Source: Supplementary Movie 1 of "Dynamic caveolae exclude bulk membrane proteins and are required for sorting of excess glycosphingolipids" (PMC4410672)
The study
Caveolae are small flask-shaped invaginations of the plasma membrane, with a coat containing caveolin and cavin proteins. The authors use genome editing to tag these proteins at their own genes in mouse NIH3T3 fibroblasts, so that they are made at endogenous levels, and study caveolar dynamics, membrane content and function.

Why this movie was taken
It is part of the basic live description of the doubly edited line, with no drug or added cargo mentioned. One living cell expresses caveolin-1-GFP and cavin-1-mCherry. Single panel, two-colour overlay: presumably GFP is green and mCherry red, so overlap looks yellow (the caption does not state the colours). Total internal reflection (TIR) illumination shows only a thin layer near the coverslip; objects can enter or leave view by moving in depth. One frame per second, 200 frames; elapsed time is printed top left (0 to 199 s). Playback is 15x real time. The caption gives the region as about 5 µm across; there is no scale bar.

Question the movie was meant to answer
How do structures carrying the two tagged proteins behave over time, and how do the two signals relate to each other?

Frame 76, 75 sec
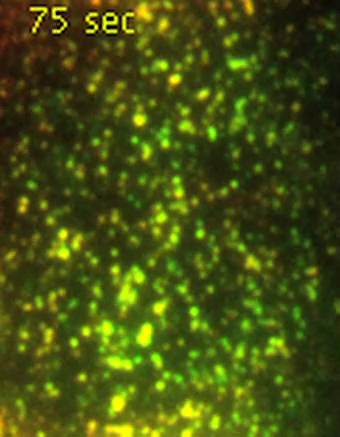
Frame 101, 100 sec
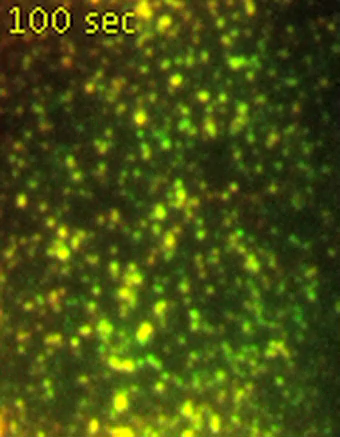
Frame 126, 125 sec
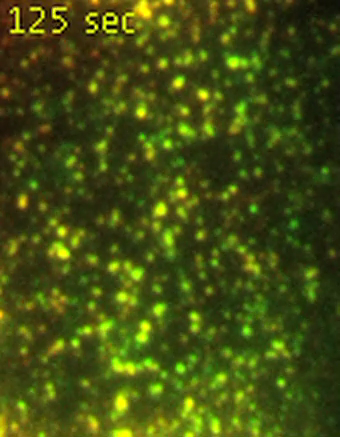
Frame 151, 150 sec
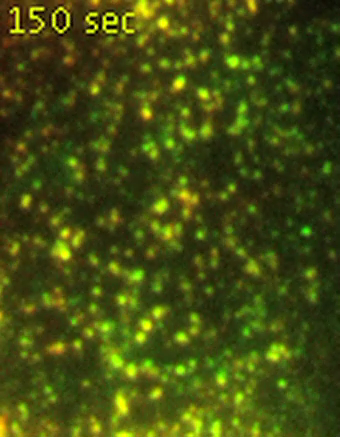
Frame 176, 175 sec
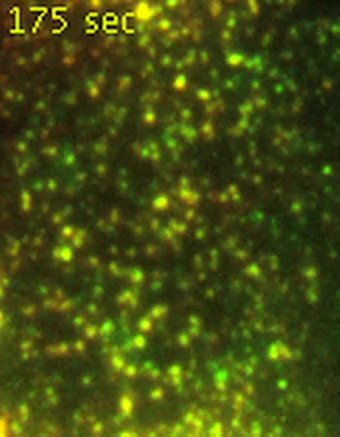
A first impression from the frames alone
Two coated units leave the same body about 20 s apart, follow nearly the same route and are both caught. Seen in frames: coated puncta leave this body at 105 and 126 s. The first stops after about five punctum widths at 107 s. The second reaches its side, creeps past, speeds up and stops at 133 s, about nine widths from its start. The source loses most of its brightest cavin-1 signal as the second leaves. Inference: a cluster may act as a repeated release site feeding one cytoskeletal track with local capture points. The pause beside the first arrival suggests an obstacle or a shared tether. Established work allows directed leaps by caveolae, but a shared source and route is not part of the background.

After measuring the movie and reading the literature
Two caveolar carriers near one cluster, one departure shown
Two fast coated particles appear about 20 seconds apart beside the same bright caveolar cluster, but a matching loss of light from the cluster is seen for only one of the two, and their paths lie about one and a half spot widths apart midway.

The tests that would settle the proposal are missing: no labelled filaments, no depth reading, no unclipped raw data, no faster imaging. The one test available, light lost at the source, came out positive for 1 of 2 departures, so a repeated release site is not shown.

Caveolae here are mostly static, with a minority riding as coated carriers under the membrane. The first reader saw two carriers leave one bright body about 20 s apart, take nearly the same route and stop.

What is seen: both runs are real, in both colours, with negligible drift, and both stop. In run 2 the brightest part of a multi-unit patch slides off over frames 125-127, runs at up to about 19 px/s, passes a parked unit more slowly and rests about 9 widths away. The patch loses green 10.3k and red 9.2k against scatter of about 1.6k. The green matches the carrier (about 11k); the red exceeds it (about 6k), unexplained. Dimmer spots stay behind. This is one event in one cell.

Run 1 differs. A weak red blob is on the patch's edge in frame 106; the unit is 12 px left of the later route in 107 and parked by 108. The patch's change is green -0.7k, red -2.4k, within scatter, though about 11k and 5k were due.

Evidence against my reading: that blob touches the patch; red falls 3.9k around frame 103; clipped green may hide a loss; the two units are equally bright in green; the routes converge at the first stop; recurrences at one place exceed a time shuffle (91 vs 51), though mostly jitter. I still favour unit 1 entering from depth beside the patch (0.55). That is inferred. A dim mobile spot also visited that edge at frames 96-97 and vanished.

A shared track and capture points are untested. The parked unit shifts 2-2.5 px as the other passes, but its own wandering is of similar size.

No other shared-origin pair was found: 0 of 2 testable movies, with a tracker that misses one-frame leaps.

The source paper already shows such carriers running, stopping and moving in and out of view; others show caveolin vesicles sliding on actin and mobile puncta in related cells. What is left is one example of a coated unit leaving a patch: a new case of known traffic.

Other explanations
1. Both units left the same body. SEEN for: red blob on the source edge at 106, slow red decline, similar unit brightness; clipped green. Against: loss test positive in 1 of 2 departures. The stated refuting condition (no matching loss) is met for run 1 within the limits of clipping. Probability 0.30.
2. One cytoskeletal track. For: same general direction, convergence at the first stop. Against: 12 px apart mid-route. The stated refuting condition (paths beyond localisation error) is met midway, on one measured position of unit 1. No filament is labelled, and a bent or moving filament is not excluded; untested. Probability 0.15.
3. Capture point or tether where they stop. For: unit 2 slows beside unit 1; unit 1 shifts 2-2.5 px (1 passage). Against: fit bias from overlap at 128-130; wandering of similar size over later frames, including return by 148. Untested. Probability 0.12.
4. Imaging artefact: drift, splices and channel offset do not explain either run. Probability <0.02.
Rivals 2 and 3 are not exclusive with the others.

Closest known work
Nearest opened: PMC4410672 (source, passages and Figs 2, 3). Same: fast two-colour single or multi-caveolar carriers that run, stop, and enter and leave the TIR layer. Left as new: one example (n=1) of the bright part of a multi-unit patch leaving while dimmer units stay; serial release is not established.
PMC8076160 (opened by passages): CAV-1 vesicles slide along labelled actin in U2OS, 1 Hz for 200 s. Differs: no sequential pair or shared source in the passages read.
PMC5640515 (opened by passages): EHD proteins build caveolar clusters; mobile caveolin-1-GFP puncta in NIH3T3, TIR at 1 Hz. Differs: no departures from single clusters in the passages read.
PMC7939723 (review, opened by passages): caveolar traffic, rosettes, TIRF depth limit; cites Pelkmans & Zerial 2005 (quantal assemblies, kiss-and-run), not opened and a possible closer precedent.
PMC3531403 (abstract only): caveolin-1 return to the membrane uses microtubules and actin.

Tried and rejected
Drift, splice and display checks: clean apart from clipping at the source.
Kymograph along run 2's route, +/-4 px band: run 2 is a streak; run 1 appears only at its stop because mid-route it lies outside the band.
Difference maps with other windows as controls: loss at the source in run 2 only.
Recurrence within 10-30 s: 91 pairs within 10 px vs 51 time-shuffled (39-65). This goes in favour of local recurrence, but the 171 starts are mostly jitter of resident spots, so I do not count it as repeat release.
Long tracks: 4 to 14 in the main movie; the single nearby-start pair has cos 0.17. The tracker misses one-frame leaps including run 1, so absence is weak.
A looser detector gave 1152 hits and was dropped.
Not possible here: filament labels, drug treatment, faster imaging, depth, unclipped raw data.

